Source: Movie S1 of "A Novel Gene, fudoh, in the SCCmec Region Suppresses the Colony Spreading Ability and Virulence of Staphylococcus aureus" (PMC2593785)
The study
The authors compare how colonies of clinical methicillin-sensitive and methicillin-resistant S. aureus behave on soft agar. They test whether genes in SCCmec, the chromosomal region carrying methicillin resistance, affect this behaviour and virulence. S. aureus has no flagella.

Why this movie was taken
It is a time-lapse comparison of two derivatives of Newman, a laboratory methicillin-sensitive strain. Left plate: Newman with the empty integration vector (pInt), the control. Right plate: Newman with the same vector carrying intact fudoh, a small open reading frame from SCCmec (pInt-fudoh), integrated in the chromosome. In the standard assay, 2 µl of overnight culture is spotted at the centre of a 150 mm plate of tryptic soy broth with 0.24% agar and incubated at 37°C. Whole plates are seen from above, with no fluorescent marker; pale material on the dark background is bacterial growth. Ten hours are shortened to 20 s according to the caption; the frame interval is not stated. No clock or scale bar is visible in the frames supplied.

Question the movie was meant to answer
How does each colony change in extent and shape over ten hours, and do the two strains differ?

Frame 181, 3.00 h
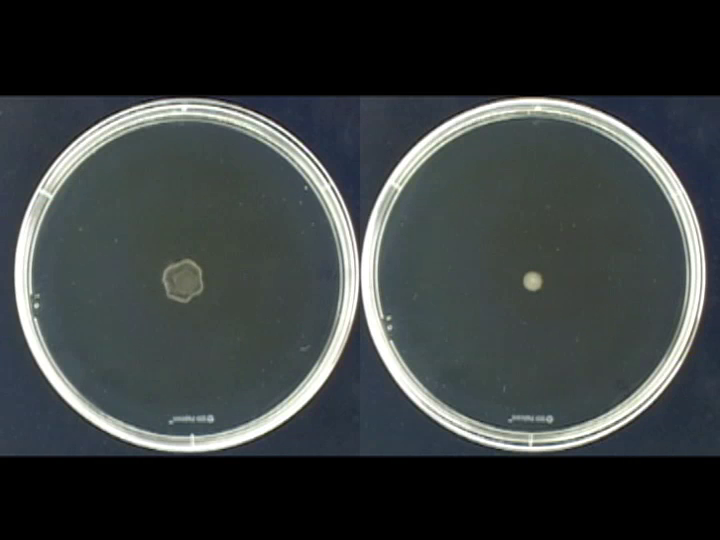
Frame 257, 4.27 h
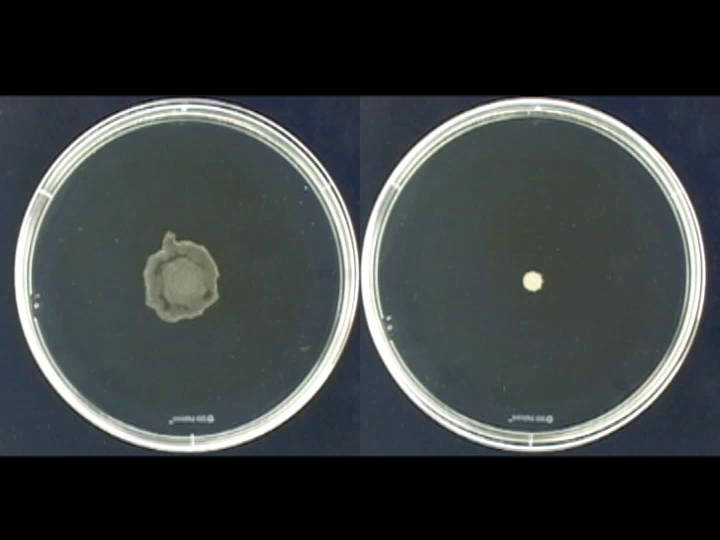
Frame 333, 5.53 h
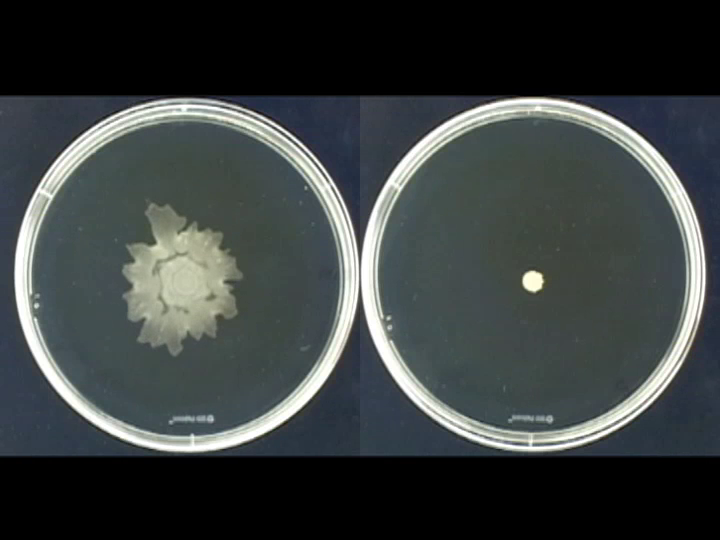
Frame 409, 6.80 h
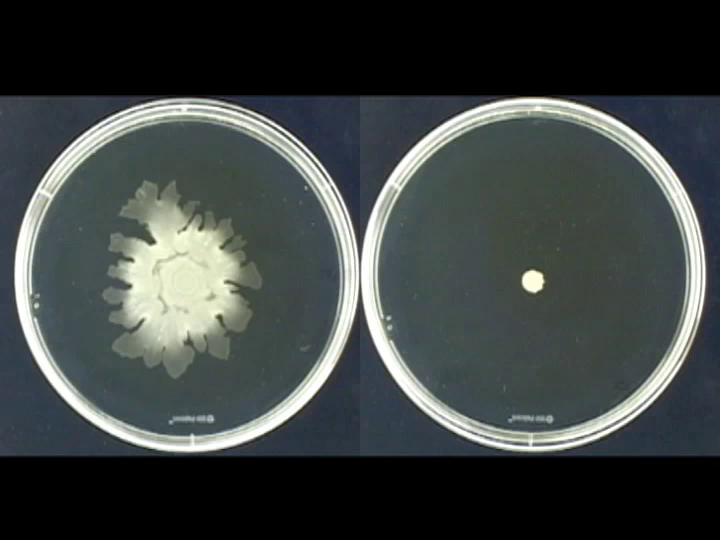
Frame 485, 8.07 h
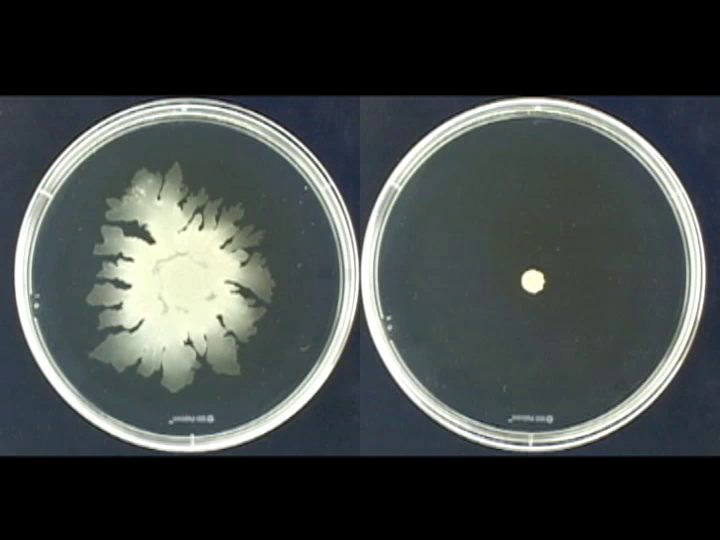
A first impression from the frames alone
The outline of the colony at about 3 h is kept as an angular plateau and a thin moat that persists for hours. From about 3.1 h the front leaves a thin, dark moat behind it. The plateau inside roughly matches the angular 3.00 h outline, and moat remnants remain visible to the end even though cells on both sides become dense. A smoothly advancing film should not leave a low-density ring in one place. The colony may spread in two phases: a slow first wave that deposits cells, then a faster sliding wave that carries cells over a zone without seeding it well. Early delivery of cells would then fix later density. Local drainage or a height step in the mat could also make the dark line.

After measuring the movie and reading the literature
A dark ring travels outward, then freezes
In one spreading Staphylococcus aureus colony, a bright rim runs ahead of a denser, slower front; the dark gap between them moves outward for over an hour, then stops and stays as a lasting ring.

The first reader saw a dark moat in the control colony and took it for the preserved edge of the 3 h colony. The moat is real; that origin is not. This is one colony, and cause is untested.

Polar kymographs show that the moat travels. Its minimum lies 14 px from the centre at 3.0 h, 18.5 at 3.5 h, 23.5 at 4.0 h and about 29 at 4.7-5.0 h, then stays. It moved outward at 178 of 179 angles. The final ring lies about 7 px outside the 3.0 h edge and does not share its shape. At 9.7 h it is still about 10 levels darker than its surroundings.

Between 2.7 and 4.7 h a bright rim runs ahead at 11-18 px/h. Behind it the edge of the dense plateau advances more slowly, and the gap grows from 10 to 25 px.

Growth alone can also produce a minimum that trails the rim and then freezes, so I tested fixed sites. Where the wake was deep, brightness refilled faster than 2 doublings per hour at 546 of 581 sites (peak 20 min), and at 492 of 581 in the plain 30 min after the minimum; the centre ran at 0.8. An assumed camera gamma of 2.2 strengthens this. Fill came later at larger radius at 61 of 61 testable angles. The strain doubles twice an hour in broth. Against this, only 65 of 477 shallow-wake sites exceeded 2 per hour: there growth suffices. I therefore claim arrival of material, cells or cell-laden fluid, only for the deep-wake sectors, at about 70%.

Why the gap freezes is open. Colony-wide, the leading rim becomes a sheet at about the same time, but across 179 angles the two times are uncorrelated (r=0.00), so I withdrew that explanation. After the freeze, strip and neighbours brighten at like rates, which is enough to keep the early deficit.

Drift, keyframes and edge sharpening do not account for it, and the fudoh plate has no moat.

The source paper's whole text says nothing of it. Its stills show uncommented central rings or gaps in pInt-mecA, pInt and K29R, but not in RN4220. The nearest paper, PMC4850448, describes floating cells, edge accumulation and carriage in water; the travelling gap, second front and frozen ring remain unreported in the open papers I checked, mostly by passage.

Brightness is not cell number. Bead or fluorescent-cell tracking across the gap at 3-5 h on replicate plates would decide.

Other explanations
(a) First reader: a slow wave sets the 3 h edge, then faster sliding. Against: the moat moves and no outline matches; front speed is 12, 11, 18, 17, 14 px/h per half hour from 2.5 h, so no step when the moat first appears at about 2.7 h. For: two phases, a poorly seeded zone, and a speed rise at 3.5 h while the moat is moving. About 5%.
(b) Growth only: a rim that deposits few cells, later more, also gives a minimum that trails the rim and then freezes, so motion alone does not exclude it. For: 477 shallow-wake sites, 412 of them within 2/h. Against: 546 of 581 deep-wake sites exceed 2/h, outward order at 61 of 61 angles, centre slower. About 15% as the whole account; it probably contributes in the shallow sectors.
(c) Fluid height or refraction, not cell number. Rates in grey levels cannot exclude it. Against as sole cause: a deficit lasting 5 h, and open gaps in the pInt-mecA still. About 15%.
(d) Camera or video artefact. Against: no drift, depth far above undershoot, no moat on the fudoh plate, motion over more than four keyframe intervals, result survives gamma 2.2. Under 3%.

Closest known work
NEAREST: PMC4850448 (opened, keyword passages). S. aureus HG001 floats on extracted water, cells drift in flowing water from about 2.5 h, and cells accumulate at the edge (coffee-ring effect suggested). Same: timing, bright edge, carriage. Left as new: a depleted gap behind the rim, a second dense front, and a gap that travels and then freezes.
PMC4683532 (opened, passages): Newman cells slide together on a wave of fluid; at 5-8 h sliding cells on a wave of surfactant disperse comets. Same: later waves of carried cells. Differs: microscopic, at dendrites, no ring.
PMC5501909 (opened, passages): review; early carriage then crowded pushing layers; its ring is surfactant outside the colony.
PMC11323471 (opened, passages): stepwise spreading then dendrites on mucin; no gap.
PMC7026375 and PMC3436756, opened, passages: water accumulation and surface proteins; no ring found.
PMC4616241 and PMC4613199, opened, passages: B. subtilis, flagellated; thin sparse water layer around a dense centre, alternating flow and growth; no frozen gap.
The group's 2007 spreading paper was not reached, and supplementary movies of these papers were not viewed.

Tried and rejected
- Moat as the kept 3.00 h outline: position and shape fail.
- Inner faint lines as an imprint of the 2.0-3.2 h outline: no correlation.
- Speed step at moat formation: none.
- Freeze caused by the rim turning into a depositing sheet: medians are close (4.37 and 4.40 h) and the colony-wide ratio rises from 0.5 to 0.9, but per-angle timing is uncorrelated. Withdrawn. Freeze time is within 2 px of the final radius, so it precedes the full stop at about 4.7 h.
- Refill faster than growth everywhere: false; 65 of 477 shallow-wake sites.
- My first refill estimate pooled all sites with a floor (median 1.8-3.1/h by radius); a check used selected sites and the peak window; a check adds all sites, an unselected window and a gamma check.
- Stop-go wiggles of the front: not pursued, as 0.4 h keyframes make fine timing unsafe.

